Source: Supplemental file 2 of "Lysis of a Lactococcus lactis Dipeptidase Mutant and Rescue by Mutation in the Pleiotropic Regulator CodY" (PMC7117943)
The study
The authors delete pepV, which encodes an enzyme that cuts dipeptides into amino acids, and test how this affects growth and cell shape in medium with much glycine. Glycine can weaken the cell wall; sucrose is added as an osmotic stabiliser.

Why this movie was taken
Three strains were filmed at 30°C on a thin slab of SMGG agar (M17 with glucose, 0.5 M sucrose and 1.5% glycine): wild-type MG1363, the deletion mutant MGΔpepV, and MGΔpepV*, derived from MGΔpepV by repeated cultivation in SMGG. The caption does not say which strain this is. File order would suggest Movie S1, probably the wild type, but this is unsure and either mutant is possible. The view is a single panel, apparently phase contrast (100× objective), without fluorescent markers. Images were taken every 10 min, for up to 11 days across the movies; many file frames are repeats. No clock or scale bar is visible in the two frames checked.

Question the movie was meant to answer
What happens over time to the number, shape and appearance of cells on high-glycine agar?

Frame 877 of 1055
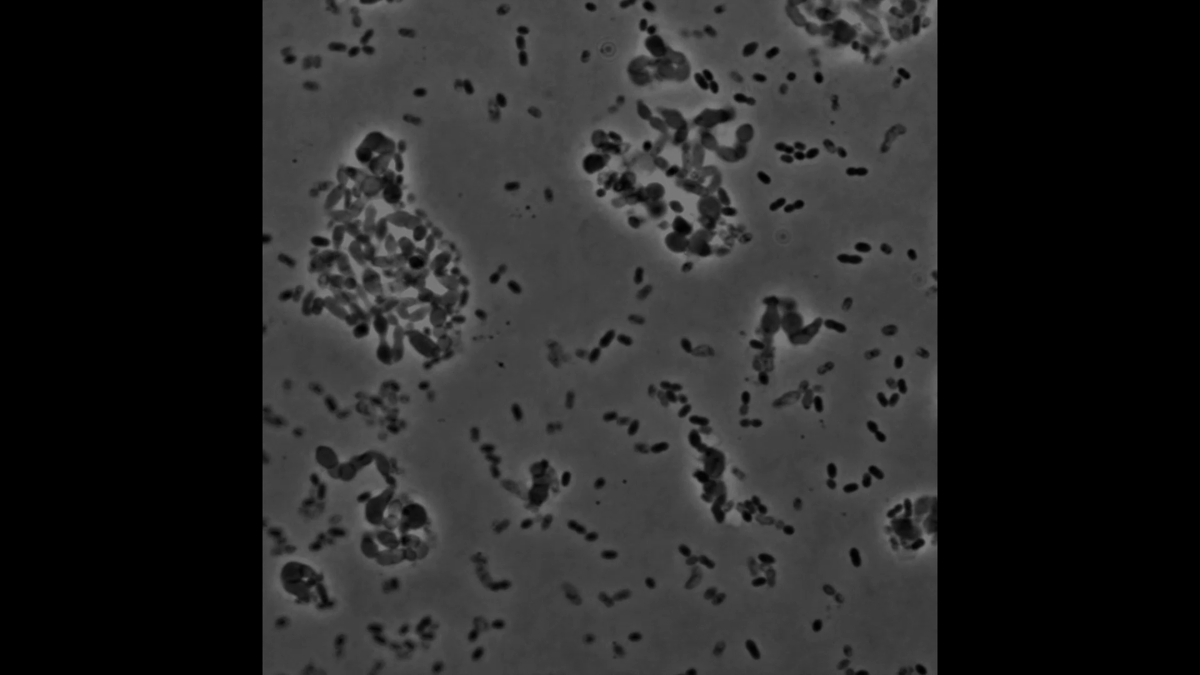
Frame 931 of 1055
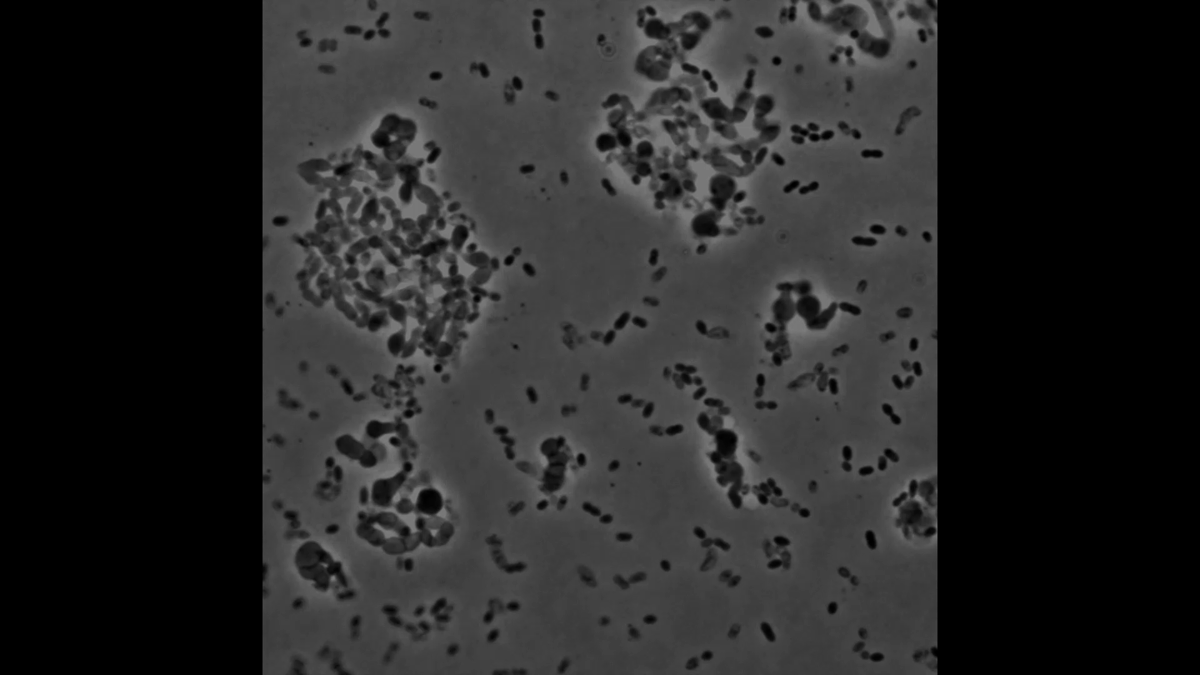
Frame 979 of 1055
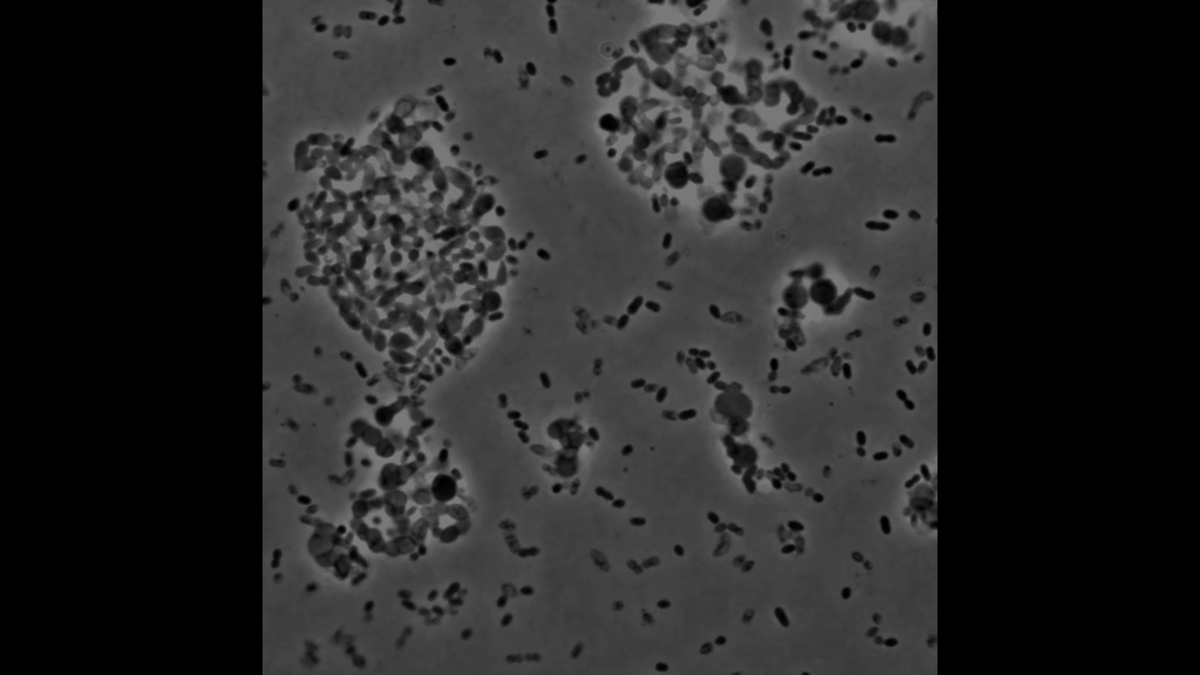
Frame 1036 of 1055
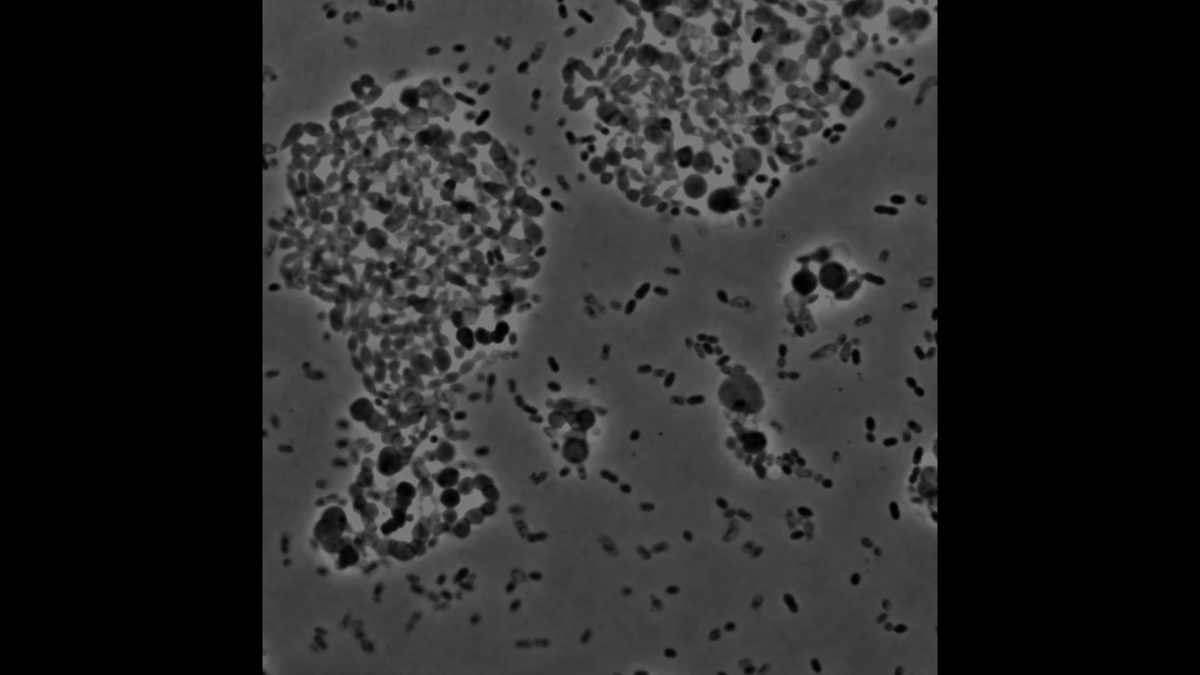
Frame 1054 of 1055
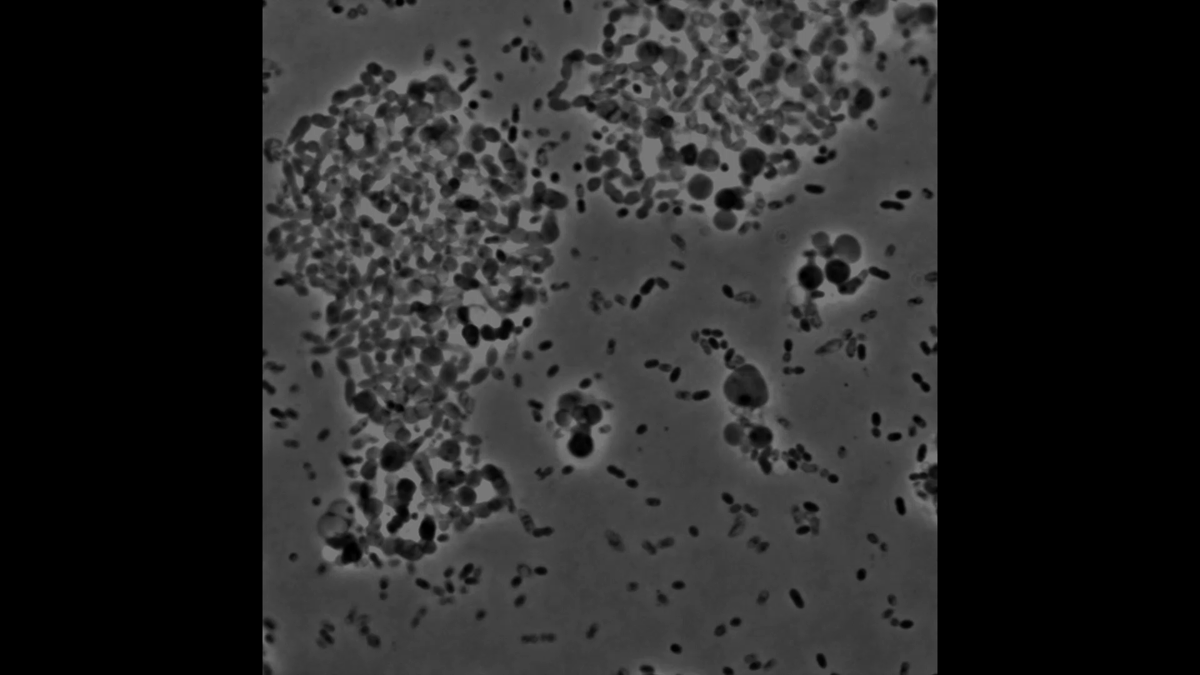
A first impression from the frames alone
Dark swollen bodies shrink as a new sphere appears against them, like a one-step volume transfer. Seen: between 873 and 877 a dark round body at the colony's lower edge becomes smaller while a grey sphere of similar size appears against it. The sphere is still there at 903 and gone by 931. Notes 18 to 20 describe similar paired shrink-and-appear jumps elsewhere. Known: Gram-positive cells under osmotic protection can extrude wall-deficient forms through wall lesions. Inference: contents squeeze through a wall gap produced by weak cross-linking, so this is not division. The background mentions swelling and wall weakening, but not extrusion in L. lactis on glycine agar.

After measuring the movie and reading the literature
Swollen bacteria suddenly empty into attached spheres
In a weakened-wall mutant of a milk bacterium on high-glycine agar, some swollen cells suddenly shrink while a round body inflates against them, as if contents were squeezed out, although most sudden losses of dark material show no such partner.

Lactococci lacking the dipeptidase PepV appear to run short of alanine for their wall when glycine is high. This movie follows survivors on sucrose-stabilised agar. Its cell groups match the MGΔpepV* row of Fig 5C, and its 422 distinct images give the same 70 h, so it is most likely the suppressor mutant and not the wild type.

What cannot be tested comes first: with no wall or membrane label and one image per 10 min, neither a wall breach nor a wall-less sphere can be shown.

The event itself is real. Between frames 875 and 877 a dark swollen body falls from 383 to 247 px and a grey sphere of 339 px appears where there had been bright background, without a stage or focus jump. The two pale together and vanish in one interval, 909-911. It is not perfectly one-step: the dark core first dipped at 871.

To put a count on it I scanned all large dark bodies. Of the 24 largest persistent drops viewed, 4 had a visible gaining sphere; most of the rest dimmed, faded in place or lysed. Two of the four are especially clean. In one, 395 px becomes 209 and 228 px. In the other, 356 px drops to 224 in one step as a sphere appears with no visible precursor, ending at 215 and 220 px. A fifth case, picked by eye, takes several images, and a sixth was judged by eye only. One apparent case proved to be lysis.

The best reading is that contents sometimes flow into an attached compartment, as in early L-form escape. Counter-evidence is substantial: summed area rose 53% in the first case, a nub or neighbour was already there in two, and only 1 of 6 pairs lysed together. An open septum between unseparated sisters, or quick division giving equal halves, remains possible.

One probable case occurs in the movie matched to the parent mutant. None was noticed in sampled frames of the movie matched to wild type, but that absence is not established.

The paper reports ballooning only in MGΔpepV, and explains it by membrane fusion after lysis. The round bodies here sit awkwardly with that restriction, though they may not be the same structures as the authors' balloons. Extrusion through wall lesions is known in Enterococcus, Listeria and Bacillus, the nearest being turgor-driven extrusion in Listeria and Enterococcus faecalis. What remains new is a set of candidate events in L. lactis on glycine. Wall and membrane labels with faster imaging would settle it.

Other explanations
1. Transfer between incompletely separated sisters through an open septum. For: the paper says these cells do not separate smoothly; D has a nub, D and E end in equal partners. Against: no visible precursor in A and E, though one could lie underneath. 0.25.
2. Fast division of a swollen sphere. For: equal partners and near-constant area in D and E. Against: donor centre hardly moves, new body lies outside its outline; A and C are unequal in density. 0.1.
3. Partial lysis with membrane fusing or resealing into a balloon (authors' explanation for MGΔpepV). For: pale larger spheres in A-C, and case G with its pale disc. Against: D and E keep two dark bodies; A keeps a dark donor to 909. 0.15.
4. A neighbour rolling into focus, or focus/stage jump. For: F had a neighbour already in place. Against, in A: surroundings unchanged, shift about 1 px, donor shrinks at once. 0.05.
Repeated or spliced frames: excluded for A.
Co-lysis in A could be local collapse of the colony, as nearby bodies shift at 911.

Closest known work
Nearest: PMC9981463 (opened at keyword passages): under osmotic protection, endolysin lesions in Listeria and Enterococcus faecalis give turgor-driven extrusion, filling and scission of wall-deficient cells. Same kind of event; differs in species and trigger, and wall loss is shown there by cryo-tomography. Left as new here: candidate events in L. lactis on glycine plus sucrose, without added lysin, wall loss unproven.
PMC10272550 (opened): B. subtilis bulging then L-form escape when wall precursors, including the D-Ala-D-Ala step, are blocked. Similar logic to alanine shortage.
PMC5589764 (opened): B. subtilis membrane extruded through wall holes, leaving ghosts.
PMC8966010 (opened): L. lactis vesicles from prophage holin-lysin, modelled as extrusion plus lysis; same species, other trigger and product.
PMC4244569 (opened) and PMC5847170 (opened): L-form induction and protoplast escape in several bacteria.
Nine searches of titles and abstracts of open papers found no whole-cell extrusion in L. lactis on glycine.

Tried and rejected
Pair finder over all new/lost dark patches: 97 candidates, swamped by growth and movement; no rate. Fixed-box optical darkness for A: contaminated by a neighbour; replaced by watershed. Automatic test for new area beside each persistent drop: returned zero for A because A's drop was caught one step late (877->879), so sphere gain in the 24 was judged by eye. Large-body count across movies: failed on visible balloons in sm003. Chance of co-lysis: the 911 patch is the largest of 42 vanish events, but many are motion; no p value. Volume conservation: fails in A (area +53%). Case G looked like a transfer in the pair list but is a lysis.

